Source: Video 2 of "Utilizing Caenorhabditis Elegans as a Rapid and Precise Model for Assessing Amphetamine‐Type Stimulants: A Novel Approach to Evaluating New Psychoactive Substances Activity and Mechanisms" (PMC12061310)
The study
The authors put worms in solutions of amphetamine-type drugs and related compounds, and score how they swim, in wild-type worms and in mutants of dopamine and serotonin signalling.

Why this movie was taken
It is an example recording of the swimming assay with one drug. Day-1 adult worms were transferred to a 10 mM drug solution and recorded continuously for 10 minutes; the video plays at 30x speed. The drug is unsure: the supplement's legend says MDA (3,4-methylenedioxyamphetamine), but the main text cites Video S2 as METH (methamphetamine). The strain is not given in the legend; it is probably wild type (N2). In the methods, the assay uses 8-12 worms in 20 µl of 200 mM sucrose with 1% DMSO in a glass spot plate well. Single view, transmitted light, no fluorescent marker; the blue tint reports nothing. Dark curved lines are worms; the small dark specks are not identified by the paper. No clock or scale bar.

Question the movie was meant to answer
How, if at all, do the worms' posture and swimming change over 10 minutes in the drug?

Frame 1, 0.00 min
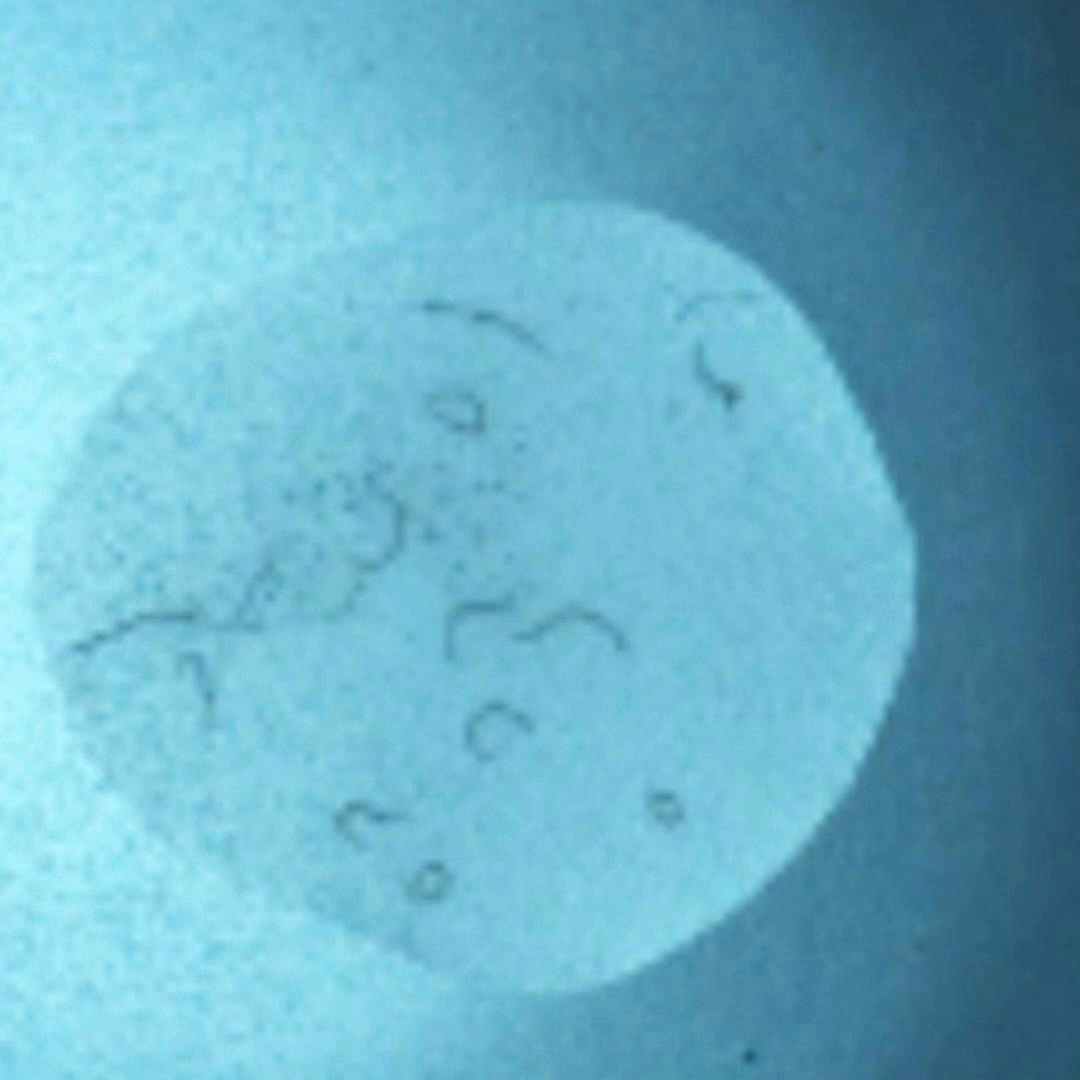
Each adult worm swims by bending its body alternately to the dorsal and ventral side. Cholinergic motor neurons contract the body-wall muscle on one side while GABAergic neurons relax the other, and in liquid this normally gives C-shaped bends at roughly two cycles per second. Dopamine and serotonin tune this circuit. In other *C. elegans* work, amphetamine stops swimming partly through the dopamine transporter DAT-1 (PMC5972276), and excess dopamine acting on DOP-3 receptors causes swimming-induced paralysis (PMC4065251). The experiment asks whether an amphetamine-type drug, METH or MDA, similarly overrides the swimming rhythm, or changes posture in another way.

In this opening frame, the roughly dozen worms show no common posture. Several hold open arcs or C shapes, one near the top of the drop is almost straight, and others are hooked or S-shaped. At least three are curled into nearly closed rings, deeper than a typical swimming bend. These may be momentary deep bends or turns, a handling or osmotic response, or a drug effect. A single frame cannot show whether any worm is moving or paralysed, nor how long the worms have been in the drug, so these mixed postures cannot serve as an untreated baseline.

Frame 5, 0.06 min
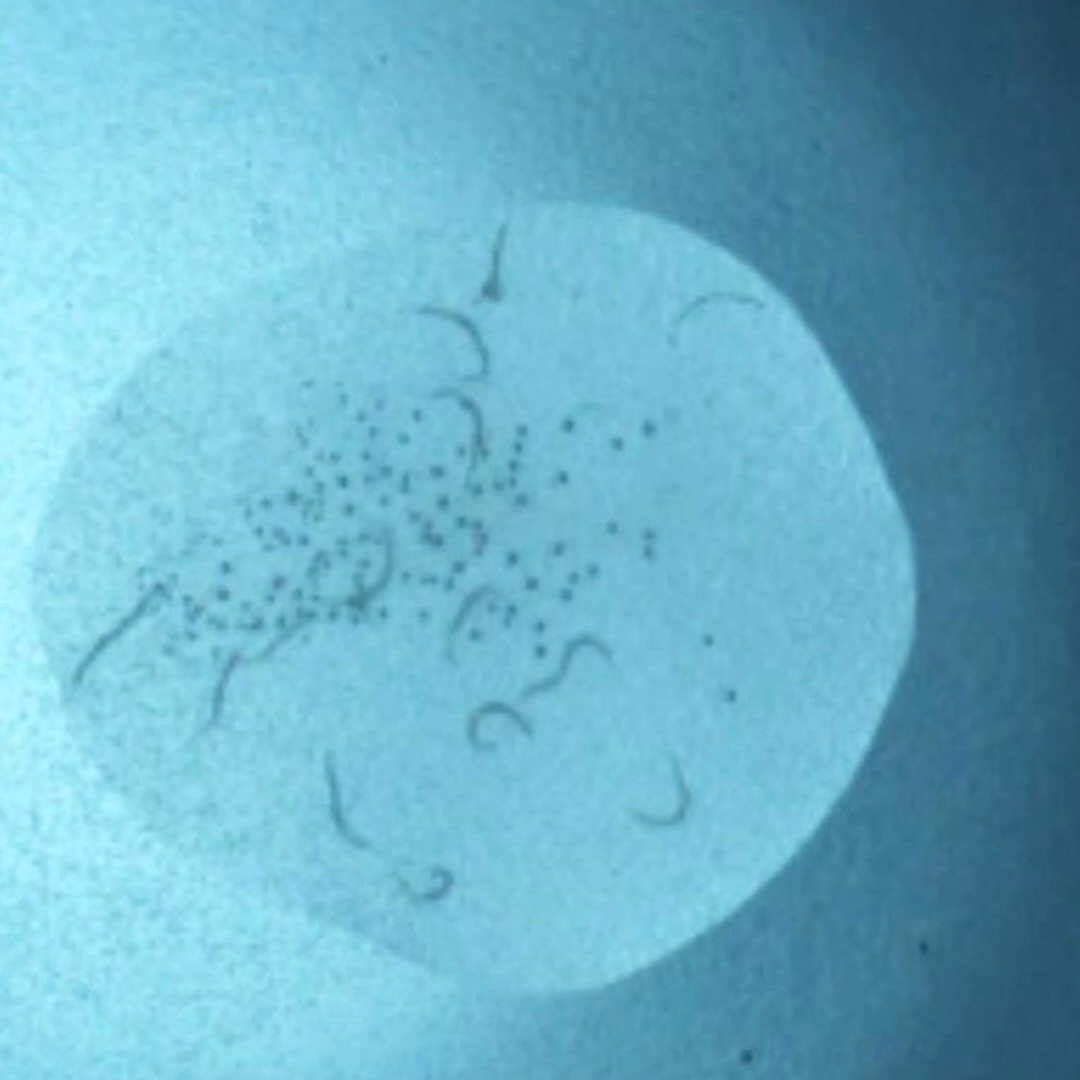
The worms' swimming cannot be judged from this change, because the opening pictures are probably stills rather than a continuous view. The worms stay frozen in exactly the same shapes for the first two seconds, which bending animals would not do; then nearly every body, the sharpness of the image and the number of specks change at once. A ring-shaped worm near the right side of the drop is replaced by an open hook, the bottom ring by a looser one, and the worm carrying a dark end has shifted about two body lengths along the rim. Swimming worms make little headway in liquid, so so large a shift in a second or two is hard to attribute to them.

The two pictures therefore probably show the same animals at separate moments. They suggest that tight coils can loosen at some point, so the body-wall muscle can relax as well as contract, but they give no speed of bending. The many more visible specks likewise cannot be dated and are not evidence of egg laying within this interval. The faint arc near the upper right edge keeps almost the same place while the worms change, so it may be a mark rather than an animal.

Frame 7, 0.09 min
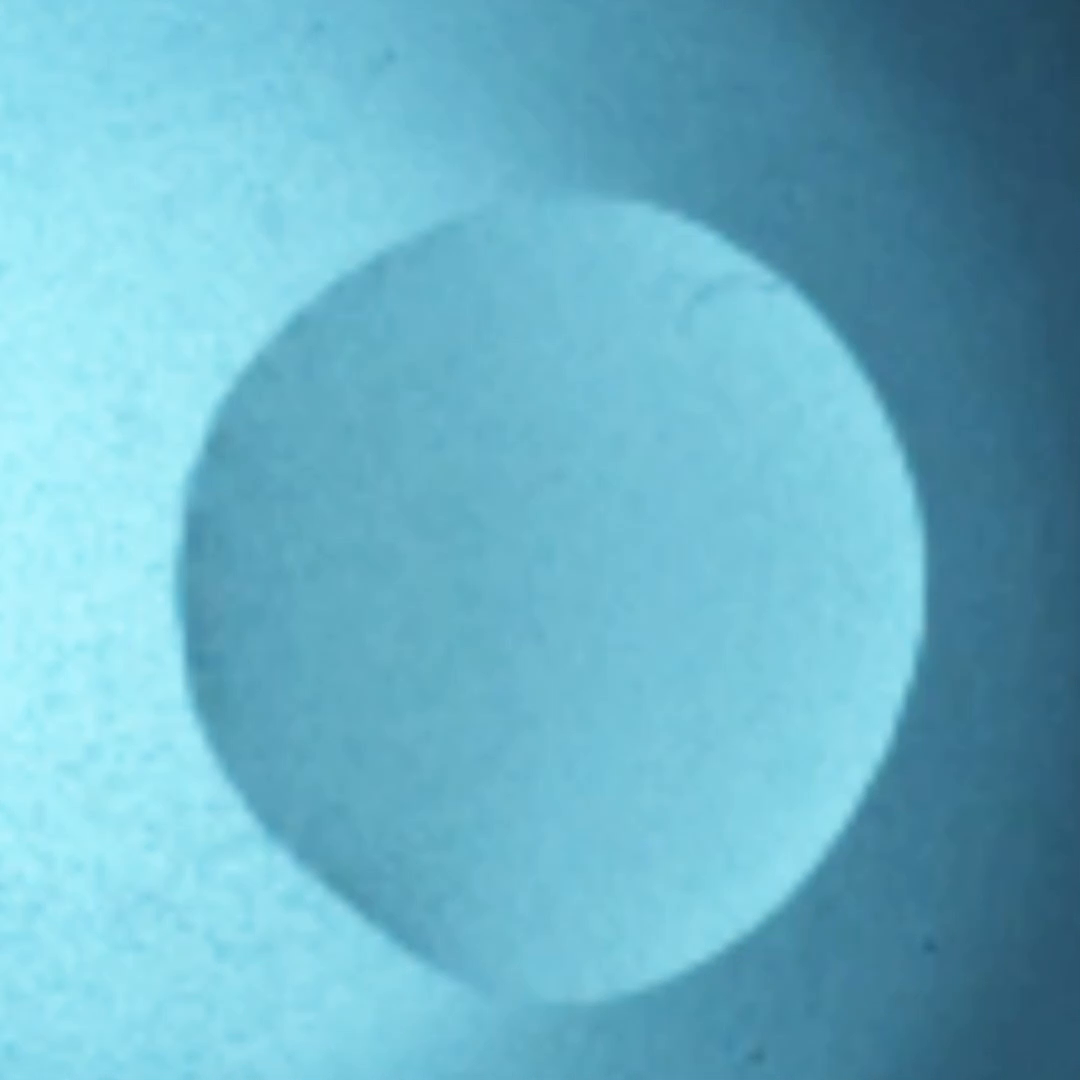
No worm behaviour can be read at this moment, because the drop now appears empty. Every worm has vanished from one sample to the next together with the specks, and the drop's outline has become narrower and rounder. No process in the animals could remove a dozen cuticle-covered adults that fast. The rim of the drop and the marks outside it remain crisp, so loss of focus is unlikely; a cut to a moment before the worms were added fits better. This is therefore not evidence of death, lysis or paralysis.

One faint arc remains near the upper right edge. It lies where a similar arc lay before, and it is thinner and paler than any adult, so it is probably a mark on the glass or liquid surface rather than a worm holding a pose. The worms seen in the opening pictures must have entered this drop at some other time, and their rings and arcs say nothing yet about how quickly the drug acts.

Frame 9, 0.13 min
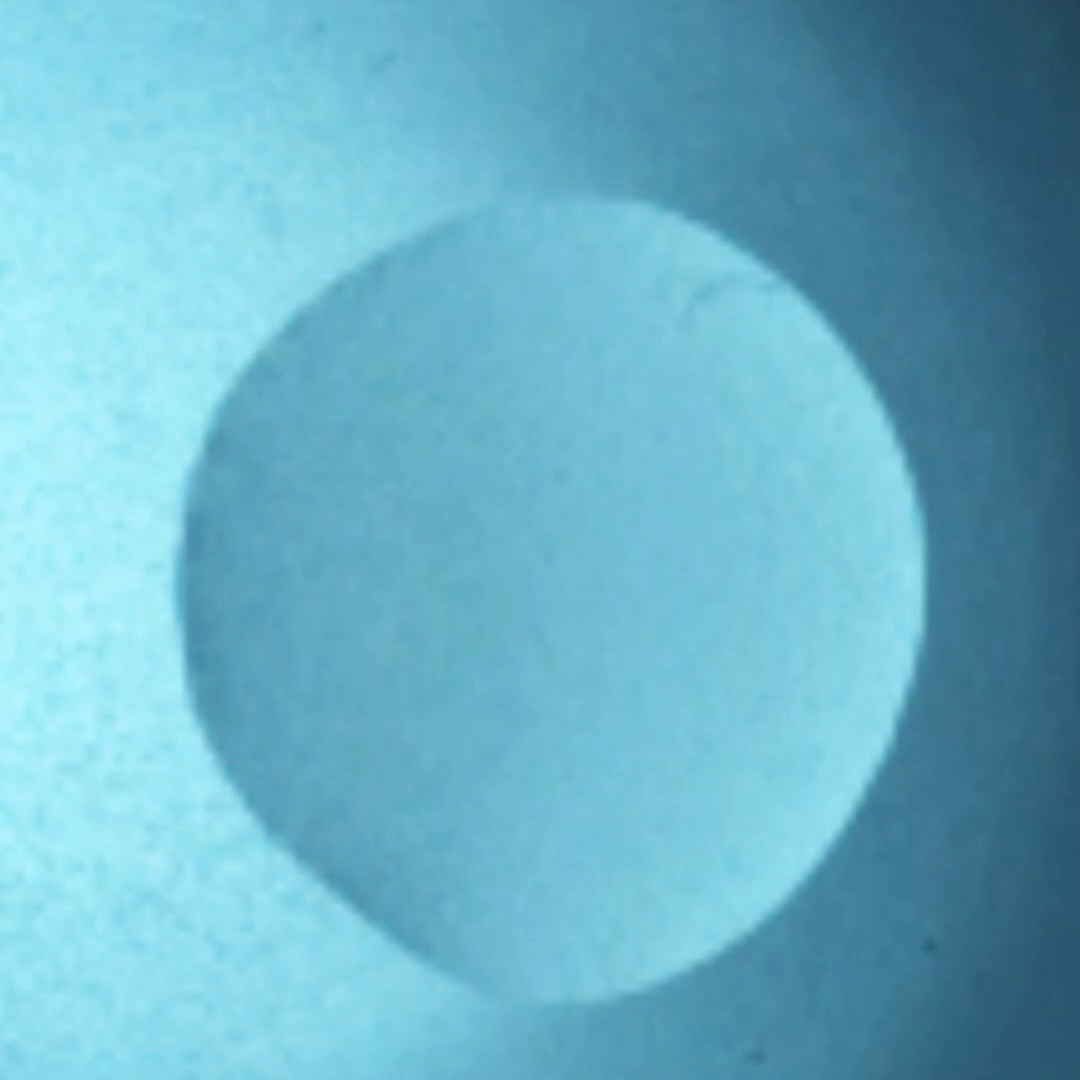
No worm swimming can be read over this interval: no adult is recognisable in the drop, and nothing changes in about two seconds beyond image flicker. The drop's rim and the specks outside it stay crisp, so the empty look is not a focus fault, and the drop probably holds no worms here because the recording shows a moment before transfer.

The faint arc near the upper right edge keeps the same place and shape, and it is thinner and fainter than the adults seen earlier, which again fits a mark on the glass or liquid surface. Its stillness is not evidence of dopamine-driven paralysis. The drug's effect can be judged only once worms are in the liquid.

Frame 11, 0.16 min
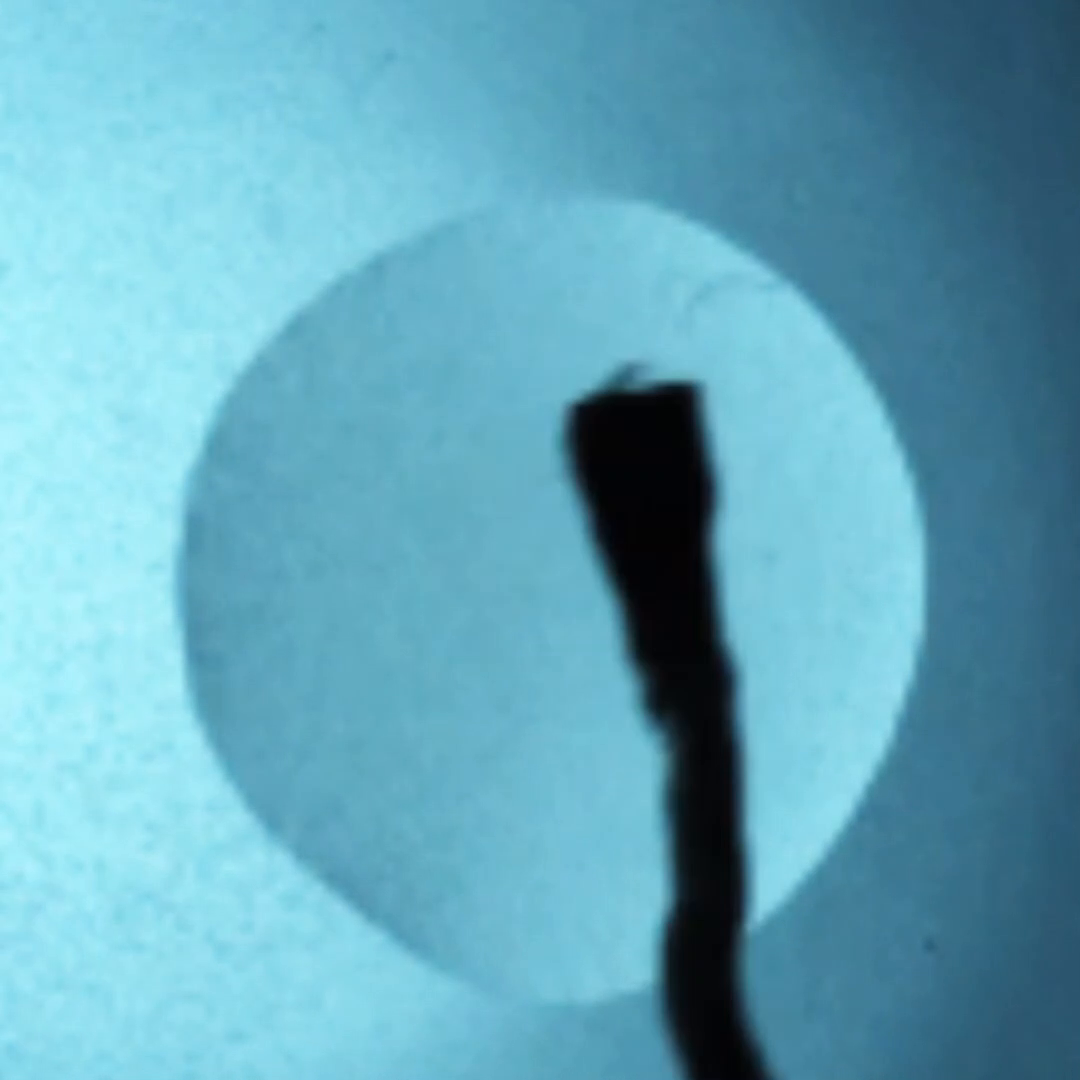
The adult worms are probably only now being delivered into the drug. A dark, flat-ended tool, most likely a wire worm pick, has entered an otherwise empty drop within about two seconds. A thin, curved thread projects from its tip and could be one or more worms coming off, but no body is free in the liquid and none can be seen bending. This supports the view that the drop was empty before transfer. The worms at 0.00 and 0.06 min therefore probably belong to later moments in the exposure, placed first as a preview, and their postures are not a baseline.

Drug exposure starts about here. The worms must also switch from crawling to swimming and adjust to the sucrose solution, so their first postures may mix handling, osmotic and drug effects. The faint arc near the drop's upper right edge is unchanged, again fitting a mark rather than a paralysed worm.

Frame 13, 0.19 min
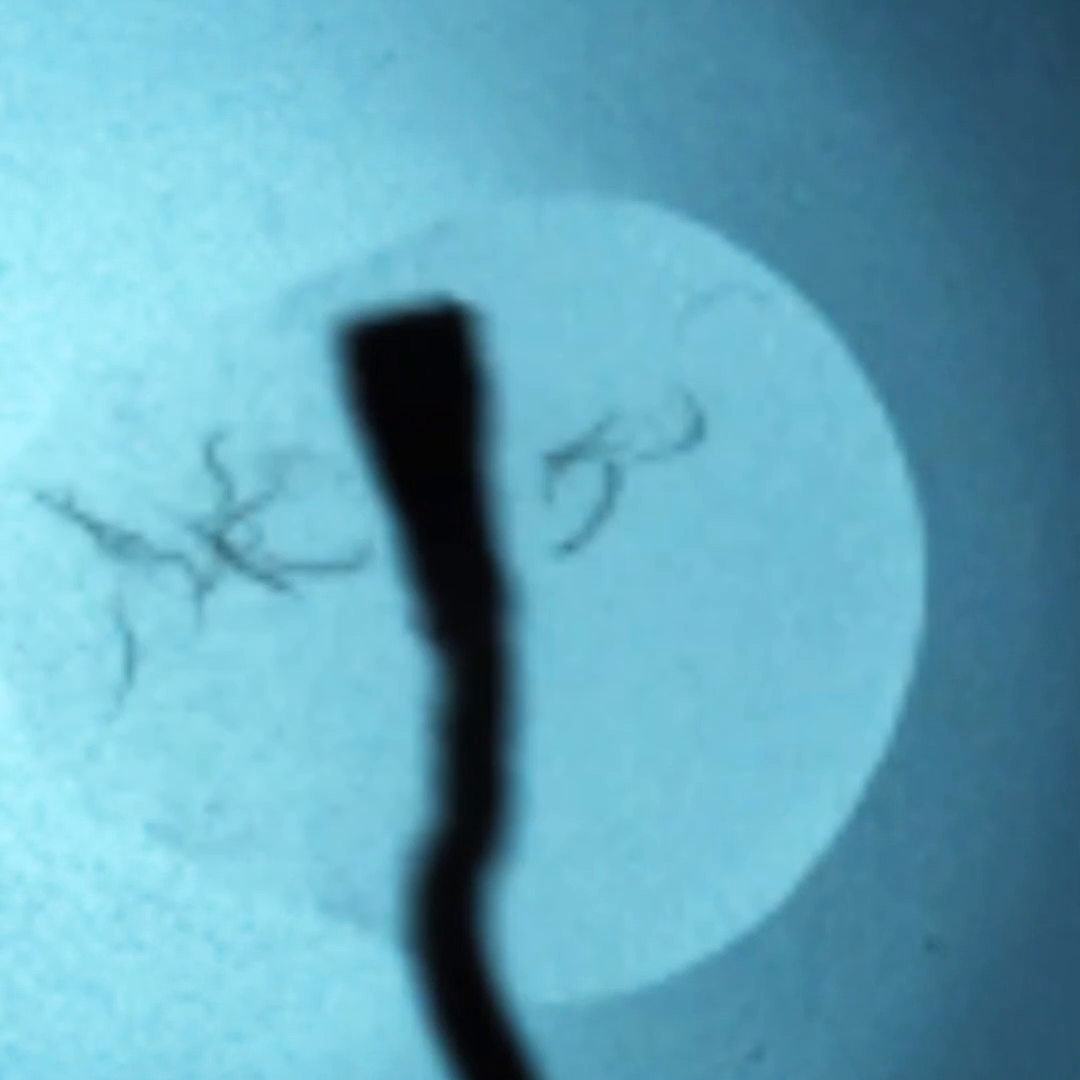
The adult worms are now in the liquid, and their exposure to the drug begins. Within about two seconds, two loose groups of tangled bodies have appeared on either side of the pick, with individuals curved into Cs, hooks and shallow S shapes. This confirms that the drop was empty before transfer. The pick probably scattered them, since swimming worms make little headway in so short a time. The left rim has also faded, and some worms lie where it used to be, so the liquid was probably disturbed or spread.

Their varied curves fit body-wall muscle bending each worm at its own phase, and the thin, smeared or doubled outlines may reflect fast thrashing, though frame blending or overlap could look the same. Drug entry through the cuticle or by swallowing has probably barely started, so these postures are a better baseline than the opening frames, but still mixed with handling and osmotic shock. The faint arc remains unchanged among the newcomers, further support for a mark.

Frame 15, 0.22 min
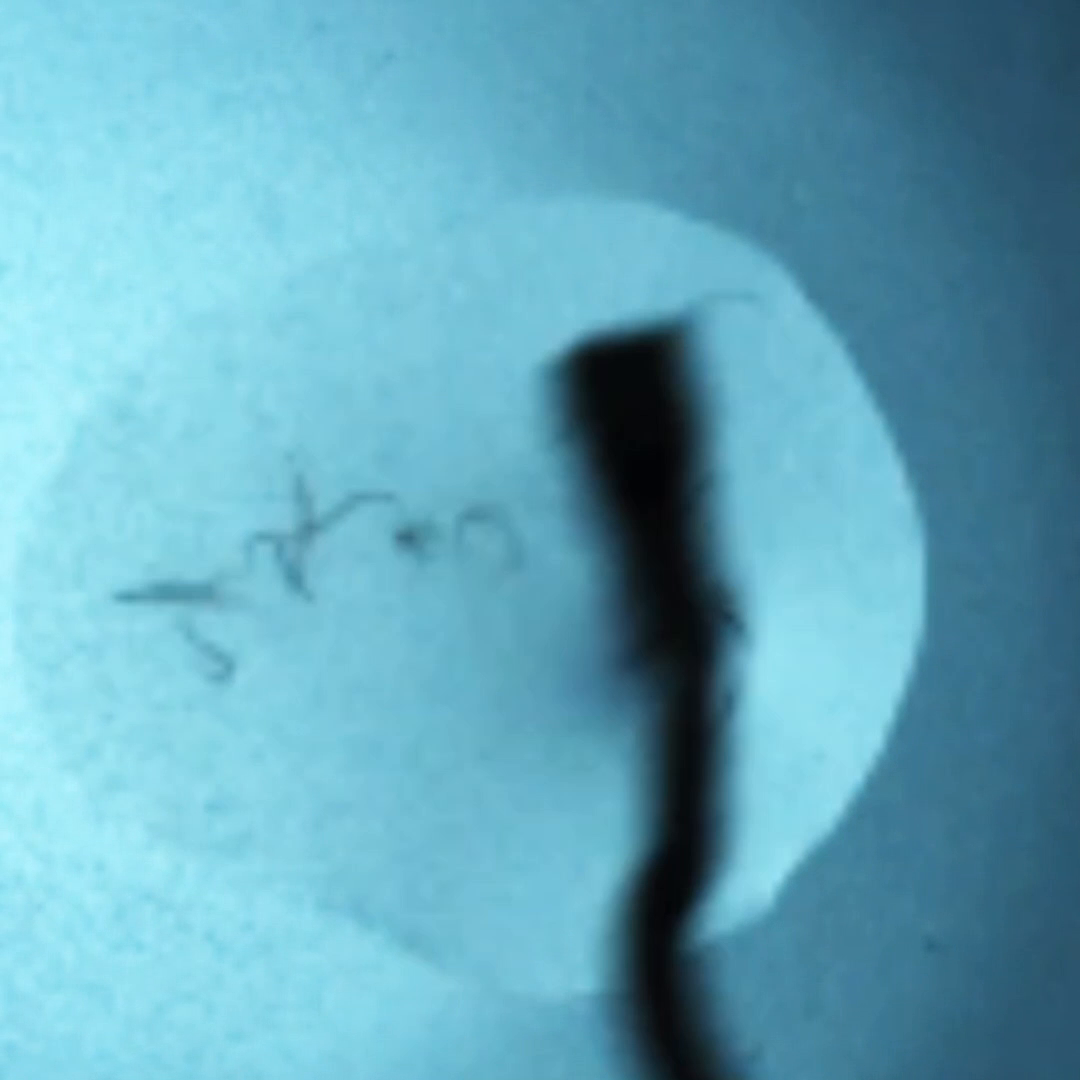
The worms are still being delivered, and most of their displacement over these two seconds is probably passive. The pick has swept across the drop, deforming the liquid's edge, and the visible worms now form a loose band on the side it left. The small group previously on the far side is gone from there; those animals may have been carried by the flow, hidden behind the pick or caught on it, where small projections show along the shaft.

Within the band, the worms have changed posture: one holds an open arch, another an S or hook, and one body, or an overlapping pair, lies nearly straight. This fits active bending by body-wall muscle, although flow can also bend a worm. A compact dark spot could be a tightly curled worm or debris. With only seconds of exposure, a drug-specific change in dopamine or serotonin signalling cannot be inferred from these shapes, and swimming can be judged only once the pick is out.

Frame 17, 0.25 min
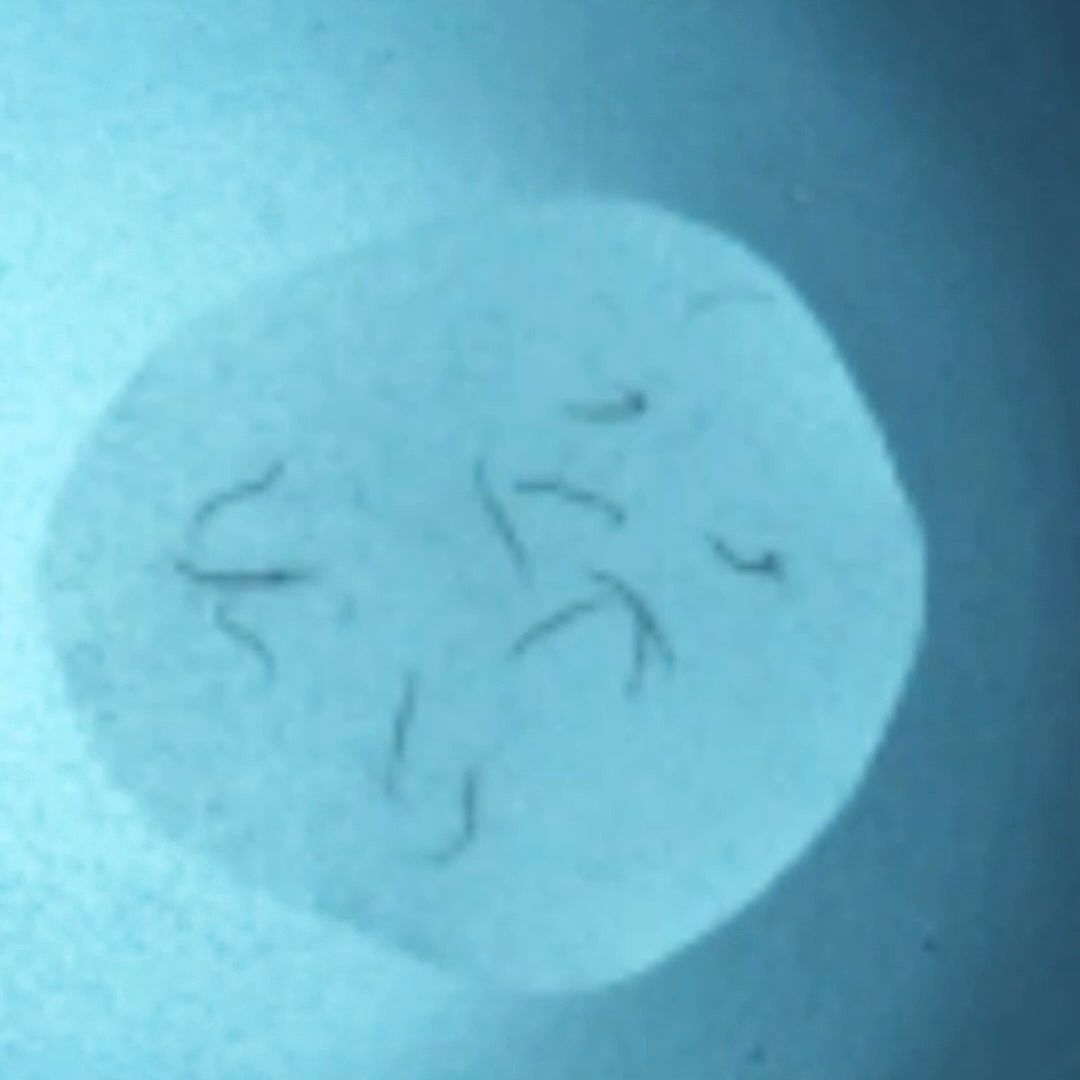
The worms are now all free in the drug, and this is the first usable baseline for their swimming. In about two seconds the pick has left, and roughly eleven or twelve adults lie spread across the drop, matching the assay's 8-12. Flow from the pick probably scattered most of them. The worms now on the far side were probably hidden behind the pick or clinging to it.

Most bodies hold shallow arcs, J shapes or nearly straight lines, as body-wall muscle would give when each worm is at its own phase of bending. Several fade at their ends, and one looks forked; this fits head and tail sweeping fast, though two overlapping worms could also make the fork. Two worms are folded into tight hooks with a dark end, perhaps deep bends or turns.

No closed rings are visible, unlike in the opening frames. If those came from later in the exposure, tighter coiling may be a drug effect, which the coming minutes can test.

